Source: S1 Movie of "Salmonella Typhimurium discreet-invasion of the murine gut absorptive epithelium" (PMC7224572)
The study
The authors compare how Salmonella enterica serovar Typhimurium enters cultured epithelial cell lines and the gut epithelium of mice, using bacterial mutants and several kinds of imaging.

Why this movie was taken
It is the wild-type case in a set of live infections of cell lines. The host cells are MDCK (canine kidney epithelial) cells, grown sub-confluent so that they are non-polarized. They express LifeAct, which labels filamentous actin (shown red). The bacteria are wild-type strain SL1344 carrying a fluorescent protein (shown green), added at about 50 per cell. The display colours were chosen for consistency and need not match the fluorophores. Single panel, spinning-disk confocal, 20x objective. The printed clock (min:second) runs from 00:00 to 23:30 over 171 frames, about 8 s apart by calculation. White arrows were added by the authors at sites of interest. The scale bar length is not stated for the movie; the related figure panels use 20 µm.

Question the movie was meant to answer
What, if anything, happens to host cell actin where bacteria contact or enter the cells, and how does this vary in time and between sites?

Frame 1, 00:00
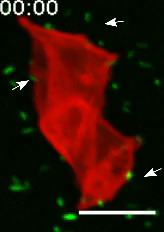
A small island of MDCK cells, sparse enough to lack full apical-basal polarity, is meeting wild-type *Salmonella* at the start of infection. LifeAct reports the cells' filamentous actin, which is concentrated in cortical bundles along the free margins and in bands that probably follow cell-cell borders or overlaps. The taut, straight to concave edges between pointed corners suggest contractile bundles pulling against anchored adhesions.

The bacteria are rods a few micrometres long. In other work, SL1344 swims along surfaces, docks and uses its type III secretion system 1 to inject effectors. SopE, SopE2 and SopB activate Rho-family GTPases such as Rac1 and Cdc42, driving Arp2/3-dependent actin assembly, while SipA binds and stabilises filaments. The resulting membrane ruffles can engulf the bacterium. The movie tests whether, where and when such a response arises.

For now, the actin cytoskeleton looks essentially at rest. Several bacteria touch or overlap the cell margins, yet LifeAct shows no clear protrusion or actin cup around them, even near the authors' arrows. Contact alone has therefore not yet produced a visible response. One actin-rich patch inside the upper cell has no obvious bacterium beside it and could be pre-existing dorsal actin; a single frame cannot show whether the touching bacteria are stably docked.

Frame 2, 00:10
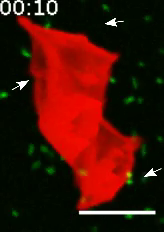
Most of the bacteria are still swimming and sampling the surface, while a few have begun to hold their place. Nearly all the rods in the medium have changed position in ten seconds, and the one touching the left margin beside the arrow has left, so that contact was transient. By contrast, a bacterium at the lower right margin near its arrow stays put and now has a second beside it, and others remain on the upper and lower left margins. These are candidates for docking, which in other work precedes effector injection, but ten seconds cannot separate firm attachment from a lingering visit.

The host cells keep the same outline, with no ruffle or actin cup at the persistent contacts. LifeAct brightens by about half in all three cells alike and washes out the middle cell's bands, but the free bacteria do not brighten with it and the change is not centred on any contact. It is therefore probably a change of exposure or display rather than actin assembly.

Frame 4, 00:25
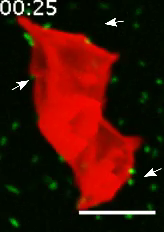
The bacteria are sorting into visitors and stayers, while the host actin has not yet responded. The rods on the upper margin, the lower left margin and the bottom tip hold almost the same positions throughout, and the pair on the lower right margin stays too. However, the upper member of that pair shifts outward by about a micrometre, so it may be tethered or swapped for a newcomer rather than rigidly docked. A bacterium has also reached the left margin at the arrow and remained for about ten seconds, replacing the contact lost earlier. Other visits are brief: the one over the lower cell is gone, and one seen at the upper right corner did not stay there.

LifeAct shows no ruffle or cup at any contact. If docking has begun, too little effector has probably been delivered to drive visible actin assembly, or injection has not started; these labels cannot distinguish the two.

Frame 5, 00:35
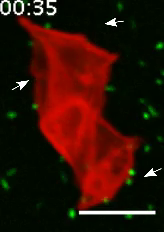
The bacteria are still sorting themselves by attachment, and the host actin remains at rest. The rod at the left arrow has gone again, so that contact lasted only seconds. One of two rods on the upper margin has also left, while new visitors touch the left margin lower down, the right margin and the bottom edge. The pair at the lower right arrow persists, its members shifting only slightly, making it the best candidate for docking so far.

Staying put is weak evidence, however: several rods lying well off the cells have also barely moved, probably stuck to the substrate. Persistence at a cell edge therefore need not mean host-specific or effector-secreting attachment.

LifeAct shows no ruffle or cup at any contact. The brightening has reversed in all three cells together, back to the level at the start, and the middle cell's curved bands are distinct again around a dimmer interior. A change that rises and falls equally in every cell supports exposure or display, rather than actin assembly.

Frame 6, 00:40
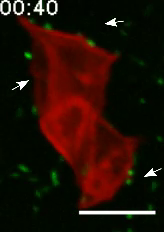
The bacteria are still scanning the cell edges, and the island has not yet answered with actin. The upper margin now carries several rods: the long-standing one remains, and others have arrived along the same edge, including a bright one near the right corner. In other work, *Salmonella* swimming close to a surface collects where cell sides obstruct its path, which could explain this clustering without any host signal. Traffic runs both ways, since the visitors on the right margin and bottom edge have gone within five seconds.

The pair at the lower right arrow holds its place, as do the rods on the lower left margin and at the bottom tip, so these remain the strongest docking candidates.

LifeAct dims across all the cells together, with the bundles unchanged in layout, so this is probably focus or display rather than filament loss. No cup or ruffle appears even at the pair, so any effector delivered there has not yet driven visible assembly.

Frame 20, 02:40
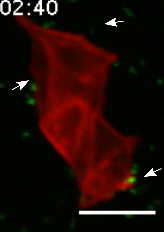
The lower cell has begun the first localised actin response, on the lower right margin where a bacterium had lingered. One of the pair left by 01:00, so only the other was a real docking candidate. LifeAct starts to concentrate around it at about 01:40, is clearly brighter by 01:55, and by 02:25 forms a patch several micrometres long that bulges the formerly smooth edge outward. The rest of the island keeps its layout, so this is local filament assembly or gathering rather than a focus change. Such a lag followed by rapid growth fits effector delivery switching on Rac1/Cdc42 and Arp2/3, probably an early ruffle, though the movie shows neither effectors nor GTPases.

More bacteria join this site from 01:55, including a very bright one at the patch's outer end. In other work, ruffles trap passing swimmers. Overlap with LifeAct does not yet prove uptake. Bacteria at the left arrow, present since about 01:55, have no comparable actin patch, so sites respond independently.

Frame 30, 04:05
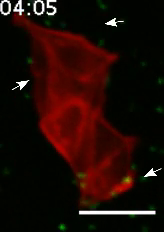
The lower cell is enlarging its actin response into a ruffle that now appears to be enclosing bacteria. At 02:40 the brightest bacterium sat at the outer edge of the LifeAct patch. From about 03:20 the signal spreads up the margin and around it, and by 04:05 the bacterium lies roughly a micrometre further inward with an actin-rich rim outside it. This fits membrane folding over the bacterium, although one optical plane cannot separate enclosure from overlap.

A second bacterium appears at the opposite end of the patch at about 03:05 and stays, so the ruffle may be recruiting or retaining others. Retention is not universal: a visitor touching its outer face at 03:45 has moved off by 04:05. The sustained, spreading assembly suggests continuing Rho-GTPase signalling, inferred rather than shown.

The left-arrow bacteria have gone by 03:20, leaving no actin response, so they were visitors. Several newcomers at the lower left margin and bottom tip have no distinct ruffle yet.

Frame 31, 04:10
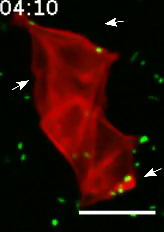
The lower cell's ruffle is holding its bacteria while contacts elsewhere keep turning over. The bright bacterium stays tucked inside the actin-rich rim and the one at the opposite end of the patch also remains, in keeping with capture or enclosure. A third is now distinct between them. It may have just been trapped, but the whole image is sharper than five seconds ago, so it could have been there unresolved. The ruffle itself has not clearly grown.

The newcomers at the lower left margin have left their places, with at most one rod now near the bottom tip, so they were mostly visitors. Two dim rods overlie the island's interior; they are probably passing over or under the cells, since five seconds is very short for entry. Others have reached the upper margin, and a bright rod or small cluster lies just off the lower cell's right corner. None of these contacts shows a LifeAct patch, so the response remains confined to one site.

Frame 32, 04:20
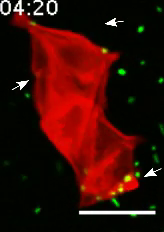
The lower cell keeps its ruffle and the bacteria already there, while more swimmers gather around it. The bright bacterium and the two further along the patch hold almost the same positions for ten seconds as surrounding rods turn over, which supports firm capture, though not yet complete uptake. The ruffle's outer end may have advanced by less than a micrometre (if the bar is 20 µm). LifeAct also brightens by 40–50% in all three cells at once, as at 00:10, so slight growth could be an exposure or display effect.

New bacteria now touch or lie close to the ruffle, one at its upper shoulder and another just below its outer face. They could be newly trapped or merely visiting.

Elsewhere, the bright bacterium off the right corner has gone, and the rods over the island's interior have left their places, supporting passage rather than entry. A rod on the upper margin now lies slightly nearer the corner, so it either slid along the edge or was replaced. None of these contacts has raised a second ruffle.

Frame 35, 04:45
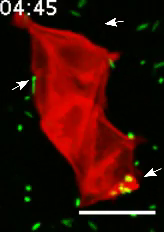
The lower cell's ruffle is gathering bacteria while contacts elsewhere on the island stay short-lived. By 04:30 another bacterium has lodged on its outer face beside those already held, and it is still there at 04:45, overlapping the LifeAct signal more. Either the rod seen just below the ruffle at 04:20 was caught, or a different swimmer was; eight-second sampling cannot tell. The earlier members barely move, which supports trapping, but increasing overlap is not proof of uptake.

Not every neighbour is caught: the one at the upper shoulder has gone by 04:30, so it was a visitor. The ruffle has not clearly enlarged, so it is probably being maintained by continuing actin turnover. A very faint LifeAct fringe beside the shoulder may be a thin membrane extension.

Elsewhere, the bright bacterium on the upper margin leaves by 04:35, and others reach the left arrow, both right corners and the bottom tip. None of these contacts has raised a distinct actin patch.

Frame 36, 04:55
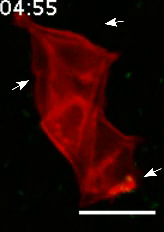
The lower cell is keeping its ruffle, and the bacteria associated with it remain there. Both labels dim across the whole field in this frame, a focus or brightness change rather than filament loss, but the ruffle keeps far more LifeAct signal than any other part of the island. Its dense actin is therefore a real local accumulation, in keeping with continued assembly, not a product of the earlier broad brightening. The middle cell's curved bands and small internal actin spots are distinct again, as after the similar episode at 00:10.

The bacterium at the ruffle's upper end is still visible in place, and weaker bacterial signal persists along the patch, so capture probably continues. Elsewhere, the rods at the left arrow, right corners and bottom tip are no longer evident, but with even the free bacteria so faint, departure cannot be separated from lost signal. No second actin patch has formed at any of these contacts.

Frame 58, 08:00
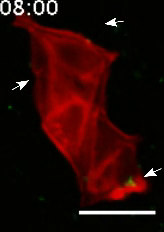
The lower cell's ruffle enters a sustained growth phase, pushing out past the bacteria it holds. Its outer end advances steadily at nearly 1 µm per minute, reaching roughly 3 µm beyond its 04:55 position by 08:00 (if the bar is 20 µm), and from about 05:15 a dense LifeAct lobe builds at the opposite end. The growth takes in the shoulder where a faint fringe was seen at 04:45, supporting a thin membrane extension there.

The bacteria gather into a brighter cluster that barely moves, so the actin front leaves them on its cell-ward side. LifeAct at the cluster's cell-ward part falls by more than a third as both lobes brighten, perhaps because actin is clearing from enclosed bacteria while Arp2/3-driven assembly continues at the front. This favours uptake, without proving closure.

Bacteria lingering on the margin just above raise no patch. A rod holds the upper margin from 07:25, with at most the first trace of extra LifeAct beside it by 08:00. The upper cell's far corner, broadened since about 04:05, before bacterial signal reached it, changes little.

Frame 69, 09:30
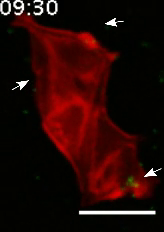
The upper cell now raises the island's second ruffle, where a rod had held the upper margin since 07:25. LifeAct gathers clearly around it by about 08:15, under a minute after it settled, and by 09:30 forms a bulge some 6 µm long (if the bar is 20 µm) with bacterial signal inside. The smooth edge elsewhere is unchanged. As at the first site, a pause followed by rapid local assembly fits effector injection and Rho-GTPase activation, with each site on its own clock.

The lower cell's ruffle is meanwhile reshaping. Its LifeAct separates into two lobes around a notch; the outer one rounds up, then becomes dimmer and more diffuse from about 09:15, with a faint fringe reaching outward. The filaments are probably thinning or spreading, though the lobe could be leaving the focal plane. The bacterial cluster stays put, much of it clear of dense actin, and another bacterium appears at the notch by 09:20.

Bacterial signal persists on the margin just above without any patch, so lingering contact does not guarantee a response.

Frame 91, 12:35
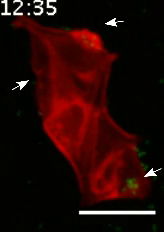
The island's two invasion sites are now in opposite phases, although the first rallies briefly. In the lower cell, LifeAct in the outer lobe has mostly dispersed by 10:05, yet the bacterium that reached the notch draws a second, smaller burst: a compact LifeAct focus grows around it from about 10:00, is strongest near 10:50 and largely disperses between 11:35 and 12:35. Margin that has just finished ruffling can therefore respond again, probably to fresh effector from the newcomer. The notch then smooths over and the faint outer fringe draws back, while the bacterial cluster holds its place in an actin-poor area inside the margin. This supports completed uptake with actin disassembling afterward, although one plane cannot prove closure. In other work, the effector SptP switches Rac1 and Cdc42 off during entry [PMC2724103], a possible cause here.

The upper cell's ruffle meanwhile grows to about 9 µm (if the bar is 20 µm). Its bacterial signal goes from one or two foci to several; bacteria reach its outer face from about 11:05, and foci lie within dense actin by 12:35, in keeping with cooperative capture.

More bacteria collect on the margin above the first ruffle from 11:05, still without a distinct LifeAct patch.

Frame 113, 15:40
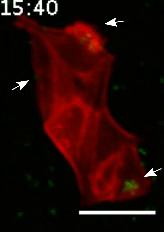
The upper cell is still driving its ruffle outward and beginning to fold it past the bacteria, repeating the lower cell's sequence minutes later. From about 14:10 a new LifeAct lobe grows along the upper margin on the left shoulder, and by 15:40 the ruffle spans roughly 11 µm and its front has advanced about 2 µm (if the bar is 20 µm). A bacterium on the outer face at 14:10 is probably the one embedded by 15:05, with actin beyond it by 15:40. Some foci now lie in weaker LifeAct on the cell-ward side, favouring enclosure without proving closure. The ragged, spreading front suggests continued Arp2/3-driven assembly, perhaps boosted by newly captured bacteria.

The lower cell keeps its cluster in actin-poor cytoplasm behind a now smooth margin, as expected after entry. The bacteria crowded above it thin to about two without raising a patch, so most were probably reversibly attached. At the left arrow, a faint bacterium that had stayed for minutes leaves by about 15:15 without a response, and another settles slightly further along the margin by 15:30, so far also without one.

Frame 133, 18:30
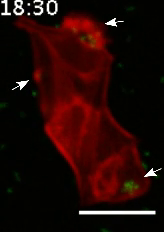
The island now raises its third ruffle, at the left arrow, around the bacterium that had settled there by 15:30. LifeAct begins gathering around it by about 16:40, a little over a minute after it settled, is distinct by 17:05 and forms a compact bulge about 3–4 µm long (if the bar is 20 µm) by 18:05, then grows little. Bacterial signal becomes harder to separate from the actin, in keeping with early engulfment. The lag again fits local effector injection and Rho-GTPase activation after docking.

The upper cell's ruffle keeps advancing, by about 2 µm, and a bacterium at its left shoulder around 16:05–16:40 is probably the one embedded by 18:05, with actin now beyond it. Among the older bacteria, actin-poor pockets open by 17:30 and sharpen, suggesting local filament disassembly or fluid-filled vacuoles while assembly continues at the front. This strengthens the case for enclosure. Deeper in the same cell, the thick actin band along its left side loses a fifth to a quarter of its LifeAct while bundles in the middle cell barely change; filaments may be redistributing toward the ruffles, but that link is a guess.

The lower cell's cluster stays put, and bacteria on the margin above still raise no patch.

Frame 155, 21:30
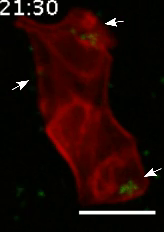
The island is passing from ruffle building to actin disassembly, with the second and third sites now following the first. At the left arrow, the small bulge loses LifeAct from about 19:00 and has largely flattened by 20:35. Its faint bacterial signal ends up just inside a nearly smooth margin, having shifted about a micrometre along it (if the bar is 20 µm). This favours uptake, though one plane cannot prove closure. The response lasted only about four minutes, far less than at the crowded sites, perhaps because fewer bacteria delivered less effector.

Further down the same margin, a faint LifeAct patch, first visible around 18:05 after brief bacterial contact, strengthens until about 20:50. No bacterium is held there and the edge does not bulge, so it may be a weak response or ordinary edge remodelling.

The upper cell's ruffle thins from its left shoulder after about 19:25, leaving a rounded LifeAct patch near the front and dense actin beside the bacteria. The front creeps outward until about 20:15 and a diffuse fringe spreads on the right flank, so assembly has probably weakened rather than stopped. The bacteria hold their places, in keeping with retention inside. The cell's thick left-side band goes on fading.

The lower cell's cluster loosens slightly within the cytoplasm. The last rod on the margin above it leaves by 21:30 without having raised a ruffle.

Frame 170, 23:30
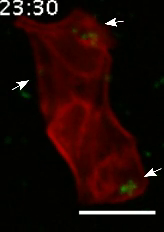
The upper cell is now dismantling much of its ruffle, so all three invasion sites end the movie with falling actin. The rounded LifeAct patch near its front persists until about 22:40, then fades and spreads out by 23:30 while the front loses some of its rounded bulge. Filament turnover is probably outpacing Arp2/3-driven assembly as Rho-GTPase signalling declines, perhaps through SptP. Shutdown is incomplete, because dense actin still lies beside the bacteria and a faint fringe remains. The bacteria barely move as the actin around them changes, supporting retention inside the cell.

At the left arrow, the last small LifeAct spot fades too, leaving a faint bacterial focus just inside the margin. The faint patch further down that margin persists with no bacterium held at it. The lower cell keeps its cluster without a renewed ruffle. Swimmers still reach the island, and one on the right margin from about 23:15 shifts along it without a response. Across the movie, then, the actin response to invading bacteria was local and transient, with onset, size and duration set separately at each site.

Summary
Wild-type *Salmonella* swims over a sparse MDCK island and makes many brief contacts. At a few sites, the host assembles actin around lingering bacteria. In other work, SopB, SopE and SopE2 drive this through Rho GTPases and Arp2/3; the movie does not show these molecules.

The lower cell responded first. LifeAct gathered from about 01:40, and a ruffle collected more bacteria by 04:45 and grew past them until 08:00. As it dispersed, a bacterium arriving at 09:20 drew a second, smaller burst that had faded by 12:35, leaving a bacterial cluster inside the margin. The upper cell began at about 08:15, under a minute after a rod settled. Its ruffle was still advancing at 18:30, then declined incompletely by 23:30. A small third bulge at the left arrow formed from about 16:40, just over a minute after its bacterium settled, and had largely flattened by 20:35. Clusters that stayed put as actin changed around them favour uptake, without proving closure. Free bacteria dim in abrupt steps (by 00:40 and at 04:55), which is focus or exposure rather than bleaching. LifeAct declines late, most in the upper cell, whose thick left-side band loses about half its signal while the middle cell's margin loses about a tenth.

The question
Host actin assembles locally into protruding ruffles around some bacteria, overlaps or encloses clusters, then disassembles. Sites differ in onset (about 01:40, 08:15 and 16:40), in size (the second reached about 12 µm, the third only 3–4 µm, if the bar is 20 µm) and in duration (about four minutes to about fifteen). The lag from settling to visible actin was about a minute or two at all three, so onset depended mainly on when a productive bacterium settled. Many contacts raise nothing.

The movie answers clearly for local actin and its variability: compare 00:40 (contact, no response), 04:45 (first ruffle), 12:35 (first faded, second growing) and 23:30 (mostly resolved). It answers only partly for entry, because one plane cannot separate inside from beneath or above. It cannot assign effectors by itself; in the companion movie of non-polarized MDCK cells with a mutant lacking *sopB*, *sopE* and *sopE2*, bacteria collect on the cells without a comparable protrusion. It samples three clear sites on one island, plus one faint actin patch low on the left margin whose link to bacteria is uncertain.

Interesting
1. Bacteria crowded the lower cell's margin beside its first ruffle from 11:05 without raising another. They may not express the secretion system, which is switched on in only about 60–65% of SL1344 in one study [PMC3167892], or that stretch of margin may be locally refractory. A refractory whole cell is less likely, because the notch bacterium raised actin there around 10:00–11:35. The observation is fairly sure, the cause unknown. Test with a *sicA* promoter reporter and staggered infections.

2. Actin cleared around the older bacteria while the upper cell's front still advanced (pockets by 17:30). Assembly and disassembly may be separated in space, with SptP or vacuole formation involved. Moderately sure. Test with three-dimensional imaging, a fluid-phase dye, membrane and Rac1 sensors, and a *sptP* mutant.

3. The lower cell's margin stayed several micrometres further out at 23:30 than at 00:00 after its ruffle dispersed. The ruffle may have formed new adhesions, or the cell may simply have spread. The shift is fairly sure, the link to invasion weak. Test with a paxillin marker and uninfected or secretion-deficient controls.

